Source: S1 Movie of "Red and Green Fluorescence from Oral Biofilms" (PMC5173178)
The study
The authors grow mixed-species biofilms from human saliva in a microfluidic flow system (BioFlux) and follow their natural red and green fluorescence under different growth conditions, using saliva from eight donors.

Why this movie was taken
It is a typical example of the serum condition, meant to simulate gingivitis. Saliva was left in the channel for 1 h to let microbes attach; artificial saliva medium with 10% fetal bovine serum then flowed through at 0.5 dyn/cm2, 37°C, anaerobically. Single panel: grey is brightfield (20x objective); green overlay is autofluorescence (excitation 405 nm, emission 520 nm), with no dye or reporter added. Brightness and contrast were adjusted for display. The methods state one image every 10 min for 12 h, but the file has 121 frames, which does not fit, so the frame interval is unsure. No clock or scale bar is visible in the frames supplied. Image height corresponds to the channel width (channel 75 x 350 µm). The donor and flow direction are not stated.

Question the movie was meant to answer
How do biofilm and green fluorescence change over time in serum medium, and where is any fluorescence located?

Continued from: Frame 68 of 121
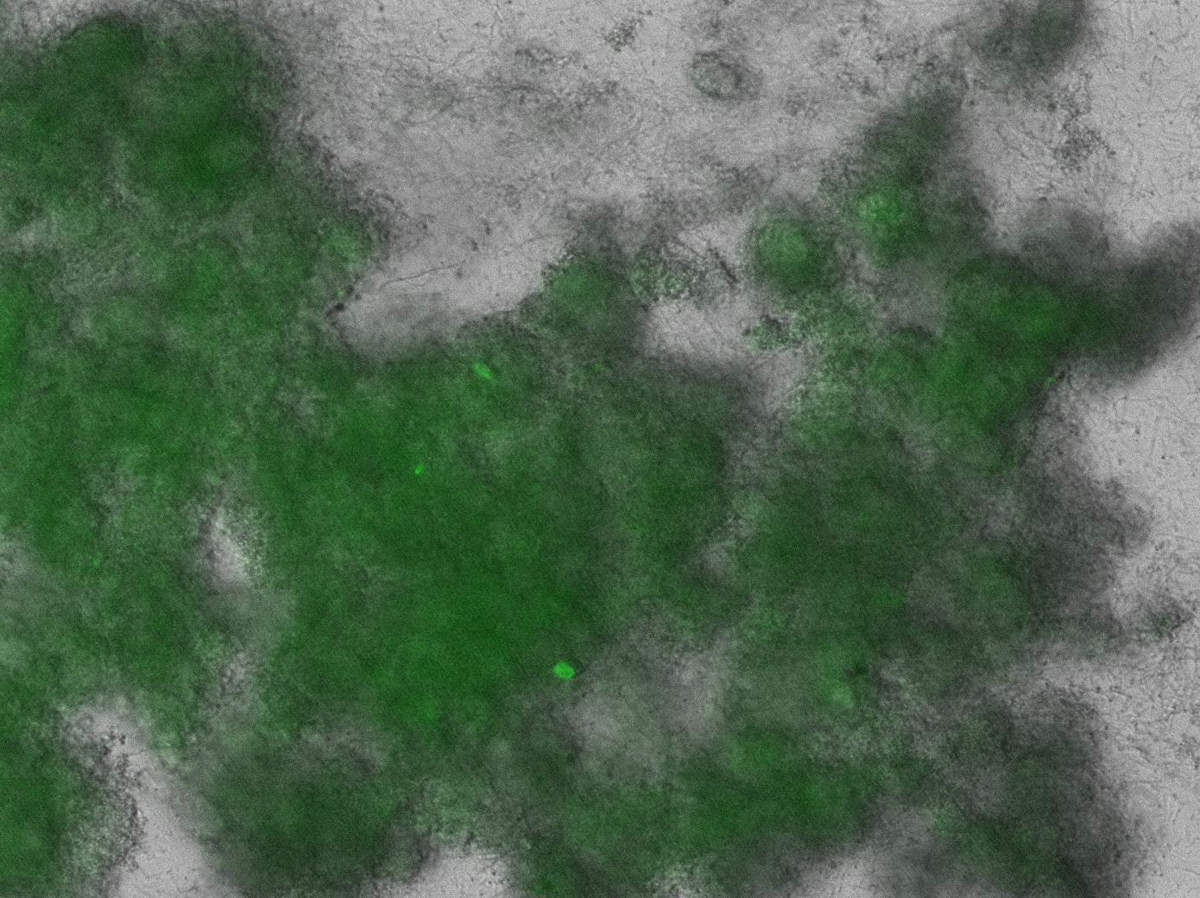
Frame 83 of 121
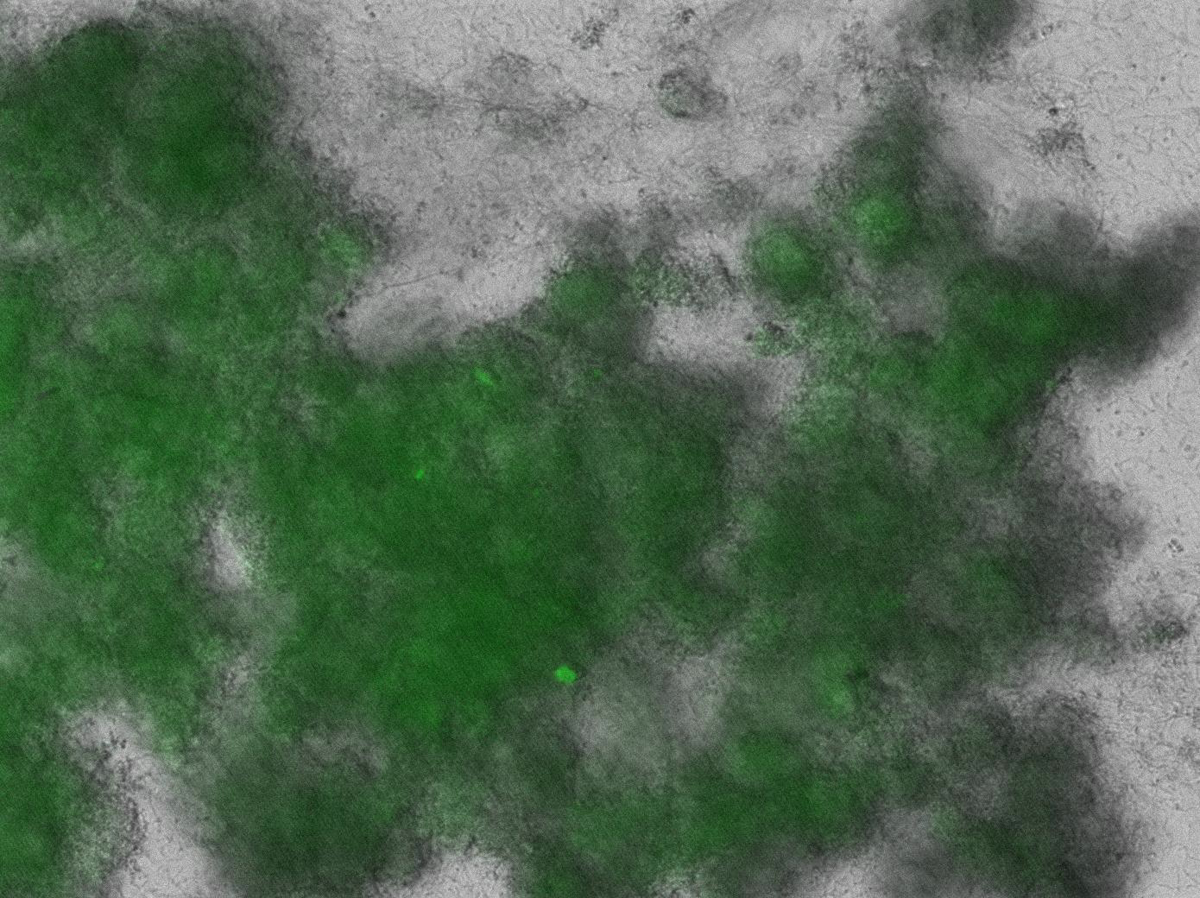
The raft remains jammed while loose material beside it still creeps upstream. Its embedded fluorescent spots shift together by only about 2 µm, no more than stage drift could give. Meanwhile the round clump in the open lane moves about 14 µm upstream, the clump at the channel edge about 23 µm and the granular patch near the arm only about 8 µm. Such slow, unequal movement, sustained over both intervals, makes quick elastic recoil less likely than I suggested; viscoelastic relaxation, contraction of the tangle or weak backflow fits better. All would require little forward drag here, as expected if the plug has starved the lane of flow.

Short, curved filaments cover at most slightly more of the open downstream floor, with no consistent gain across it, so any growth of attached cells there is slow.

The 520 nm haze keeps its pattern, with any change no larger than frame-to-frame flicker, so its rise has slowed or levelled off. Nutrient limitation inside the blocked mass is one possible cause. The arm's tip stays nearly dark, so its difference from the core persists.

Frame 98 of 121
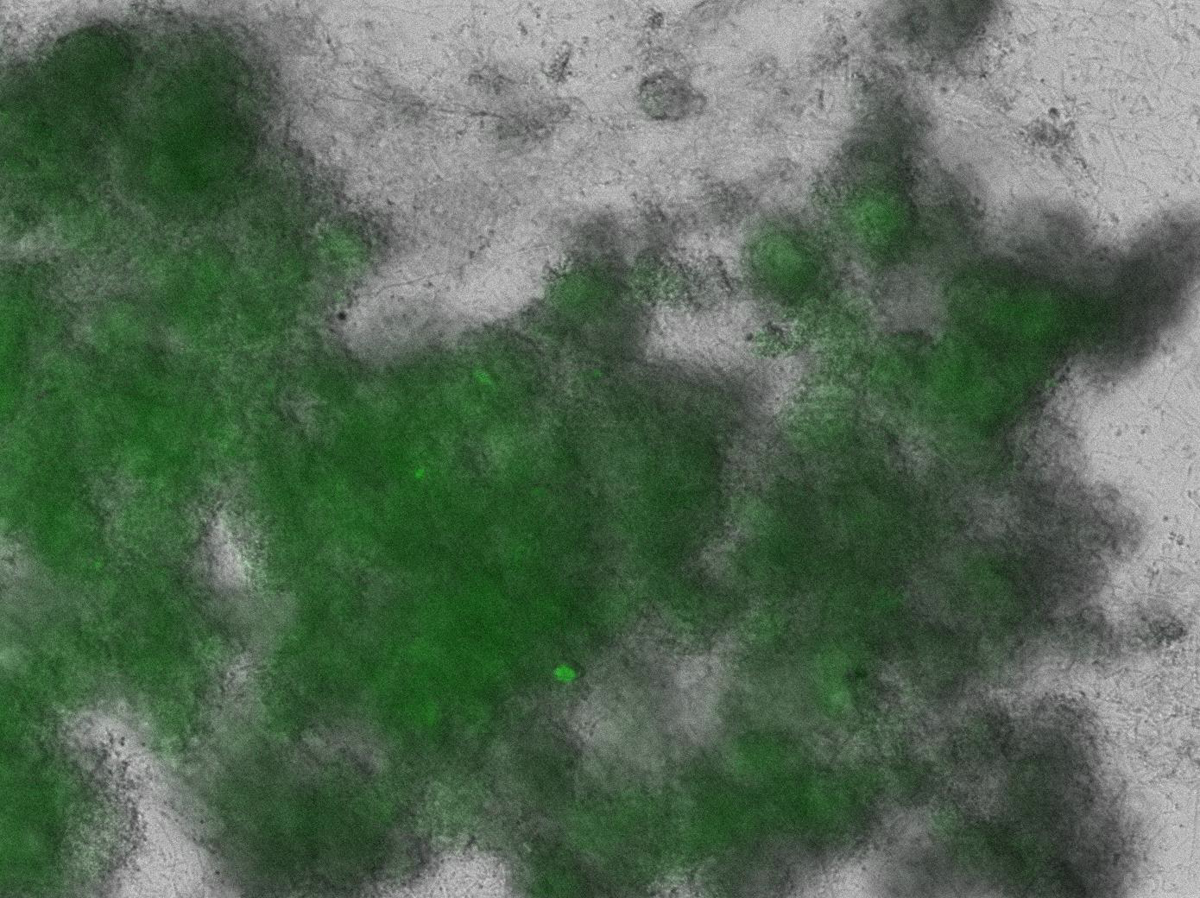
The raft is still jammed, and the tangle beside it is probably settling toward mechanical rest. The embedded fluorescent spots and the dark particle hold their positions, while the round clump in the open lane creeps only about 8 µm further upstream and the clump at the channel edge about 9 µm. The granular patch near the arm barely shifts. Over three equal intervals the round clump's drift falls from about 23 to 14 to 8 µm, as expected if stretched filaments and matrix are relaxing viscoelastically. Steady backflow fits less well, although a weakening one is still possible.

Fine, curved filaments on the open downstream floor show no consistent gain, so growth there is slow or absent.

The 520 nm haze shows no further rise. A small dip at the end is shared by the surface-held bright body, so it reads as illumination flicker rather than loss. Net fluorophore gain has probably stalled, perhaps through nutrient limitation or loss balancing production; one embedded bright spot keeps fading, as photobleaching would predict, although focus could contribute. The arm's tip remains nearly dark, so little fluorophore seems to be spreading or forming there.

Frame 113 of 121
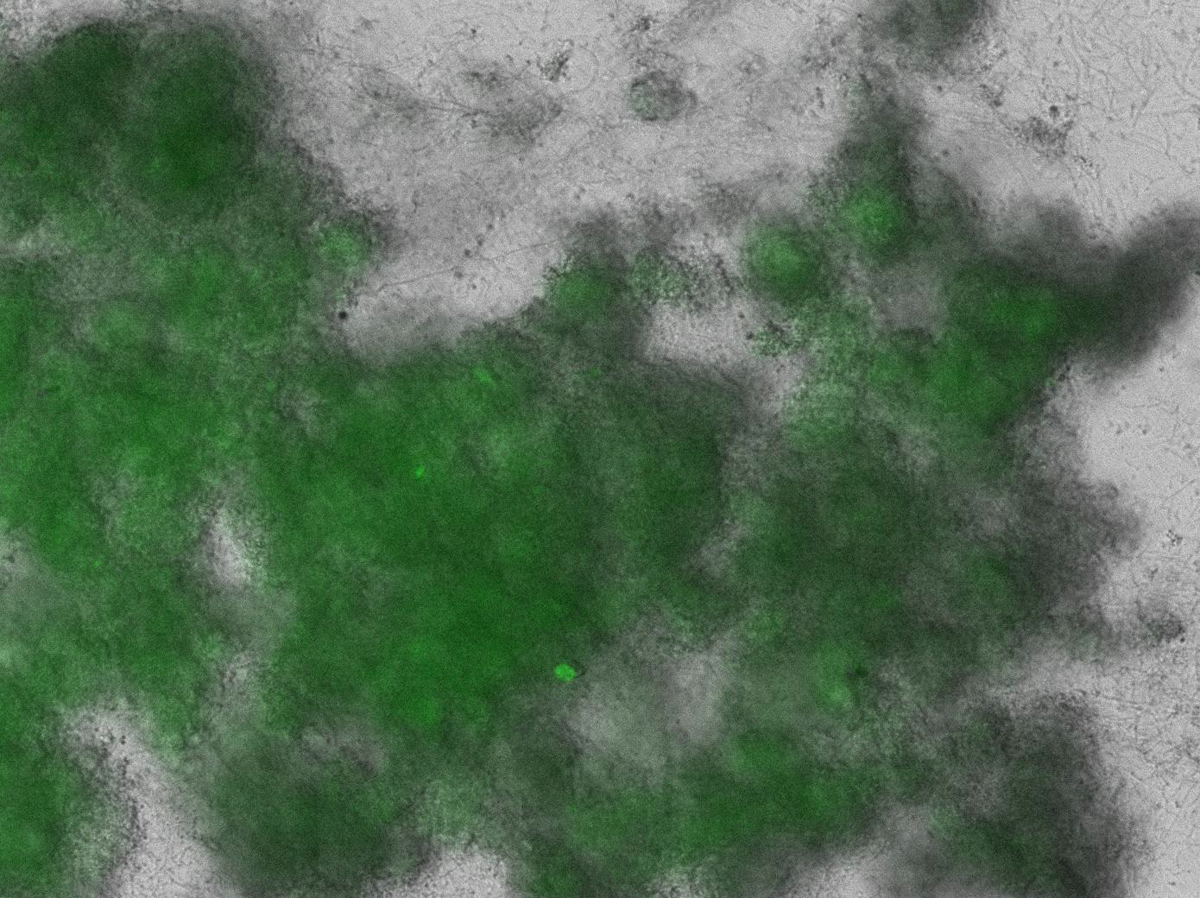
The jammed raft is now close to mechanical rest. Its embedded fluorescent spots and dark particle hold their positions, and upstream creep of the round clump in the open lane has fallen to about 5 µm, with the clump at the channel edge moving about 4 µm. This continued slowing again fits a stretched tangle using up its stored tension, though a fading backflow would look similar.

Curved filaments on the open downstream floor cover no more area than before, so there is no clear growth of attached cells there even though shear is probably weak; blocked nutrient supply is one possible reason.

The 520 nm haze keeps its pattern, and its level differs from the last interval only within flicker, so a plateau is the safer reading, with production stalled or balanced by loss. The arm's tip stays nearly dark, so the fluorophore is probably retained by particular cells or matrix rather than spreading freely.

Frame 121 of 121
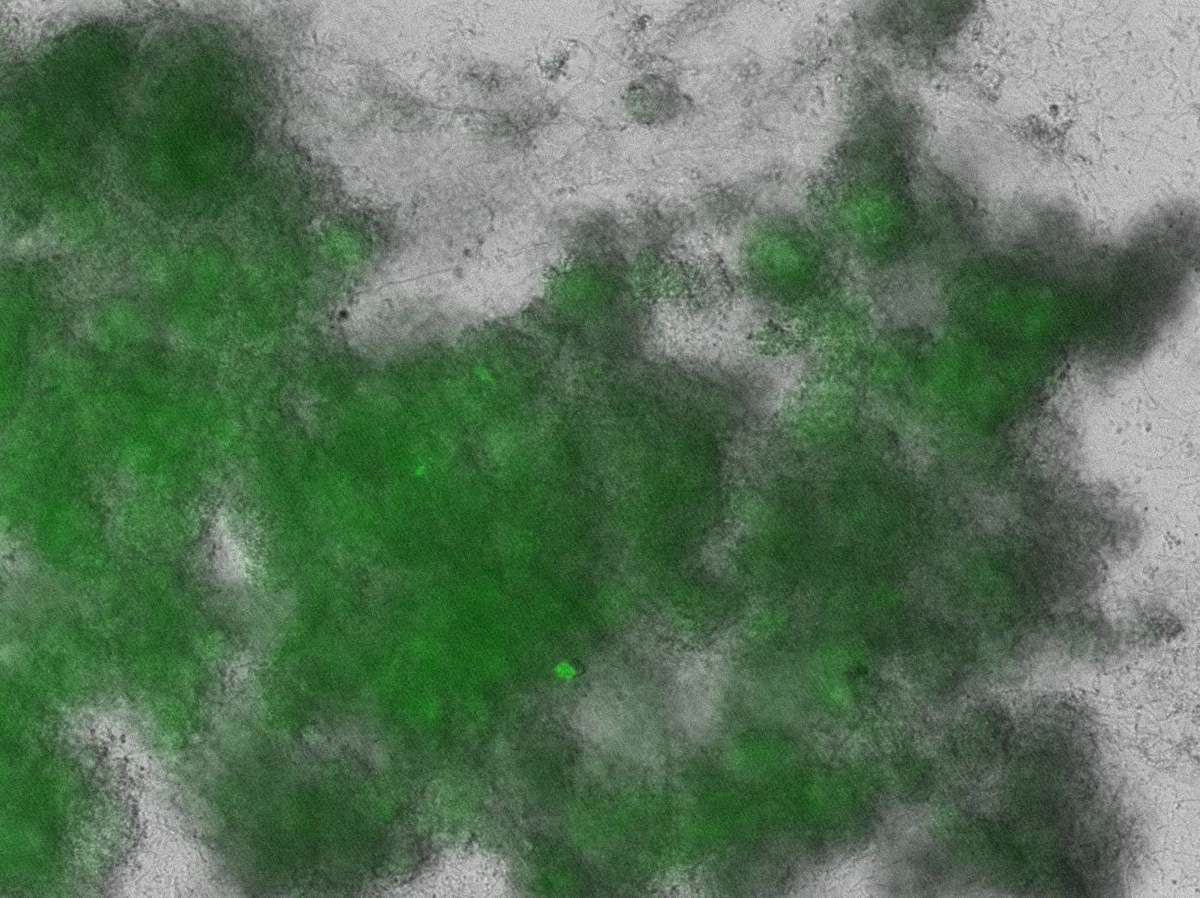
The movie ends with the raft still jammed and its tangle near mechanical rest. The embedded fluorescent spots stay within about 1–2 µm, and the round clump in the open lane moves only about 1 µm, too little to separate creep from stage or focus change. With no new mass arriving, the plug has persisted for far longer than the earlier rafts, probably through shared tethers or wedging.

The curved filaments on the downstream floor cover about the same area as before, so attached cells there show no measurable net growth.

The 520 nm haze keeps its pattern: strong in the core, upstream mass and rounded clumps, nearly absent from the arm's tip. It flickers more strongly here and ends about a tenth brighter, but the surface-held bright body brightens by a similar share, so this is probably illumination and the plateau stands. In this movie, green autofluorescence therefore marks particular dense regions and discrete particles, not all biomass. Its earlier rise in the jammed raft suggests metabolic accumulation, possibly of flavins, but the fluorophore and its producers remain unidentified.

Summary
Salivary bacteria build this biofilm by growing, tangling and being carried by flow. Times are given as frames because the interval is uncertain: about 6 min if the file spans 12 h, or 20 h in total at 10 min per frame. Sparse attached cells first thinned, then clumps enlarged and put out filaments by frame 16. From frames 20 to 26, tangles and two giant rafts (frames 23 and 25) arrived and washed away within single steps, too fast for growth, while several small anchored clumps stayed. Those clumps thickened gradually to frame 30. More masses arrived at frame 31. A raft stalled by frame 37, was pushed downstream at frame 38, then jammed soon after and held to frame 121, probably through shared tethers or wedging. Diffuse 520 nm autofluorescence in its core stayed nearly level over frames 40–49, rose to about frame 70, then levelled off. The neighbouring tangle crept upstream and slowed, probably as it relaxed. Mechanics therefore shaped biomass here as much as division did.

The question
Partly. Biofilm cover rises, but in jumps: from sparse clumps (frame 1) to filaments (16–30), passing rafts (23, 25) and a persistent mass (after 38). No 520 nm signal is evident in frame 1. Faint spots mark a few clumps from frame 2 and a bright particle lands at frame 8. Signal then takes two forms: discrete spots, several at refractile bodies about 10 µm across (22–23, 30), and haze in dense biofilm. Haze roughly doubles in the jammed core (40–70), then plateaus to frame 121. It is strongest in the core, upstream mass and rounded clumps, and nearly absent from thin filaments and the arm's tip. The study's red-channel movie of this same field marks the same regions and particles, but its red haze peaks near frame 55 and then falls while the green stays high, so green is not simply spill-over from red. The study's sucrose movie also has green-glowing rafts, at least briefly (frame 46), so green haze is not unique to serum. One unsectioned field, adjusted for display, cannot separate concentration from depth, identify the fluorophore or show that serum is responsible.

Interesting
1. Neighbouring dense regions differ in fluorescence: rounded clumps glow while the arm's tip stays nearly dark (53–121), and the red channel shows the same patches. Green could be flavins, which rise in stressed bacteria [PMC6092379]; red could be porphyrins, a known source in oral bacteria [PMC10137314]. Species, metabolic state or stress could differ, although depth and focus contribute. The pattern is clear; its cause is uncertain. Confocal spectral or lifetime imaging, followed by species-specific FISH and viability staining, would test this.

2. Rafts wash away repeatedly until one jams, perhaps because enough filaments share the load or the mass spans the channel depth. I am confident of the turnover, moderately so of tethering. Flow tracers, optical sections, stepped shear, and DNase or protease treatment could separate these causes.

3. Material beside the plug creeps upstream and slows: one clump moves about 23, 14, 8 and 5 µm in successive 15-frame intervals (53–113). Viscoelastic relaxation of stretched filaments is likely, but fading backflow or active contraction remains possible. Tracer beads would reveal local flow; cutting filaments with a laser would reveal tension; killed biofilms would test whether living cells are needed.

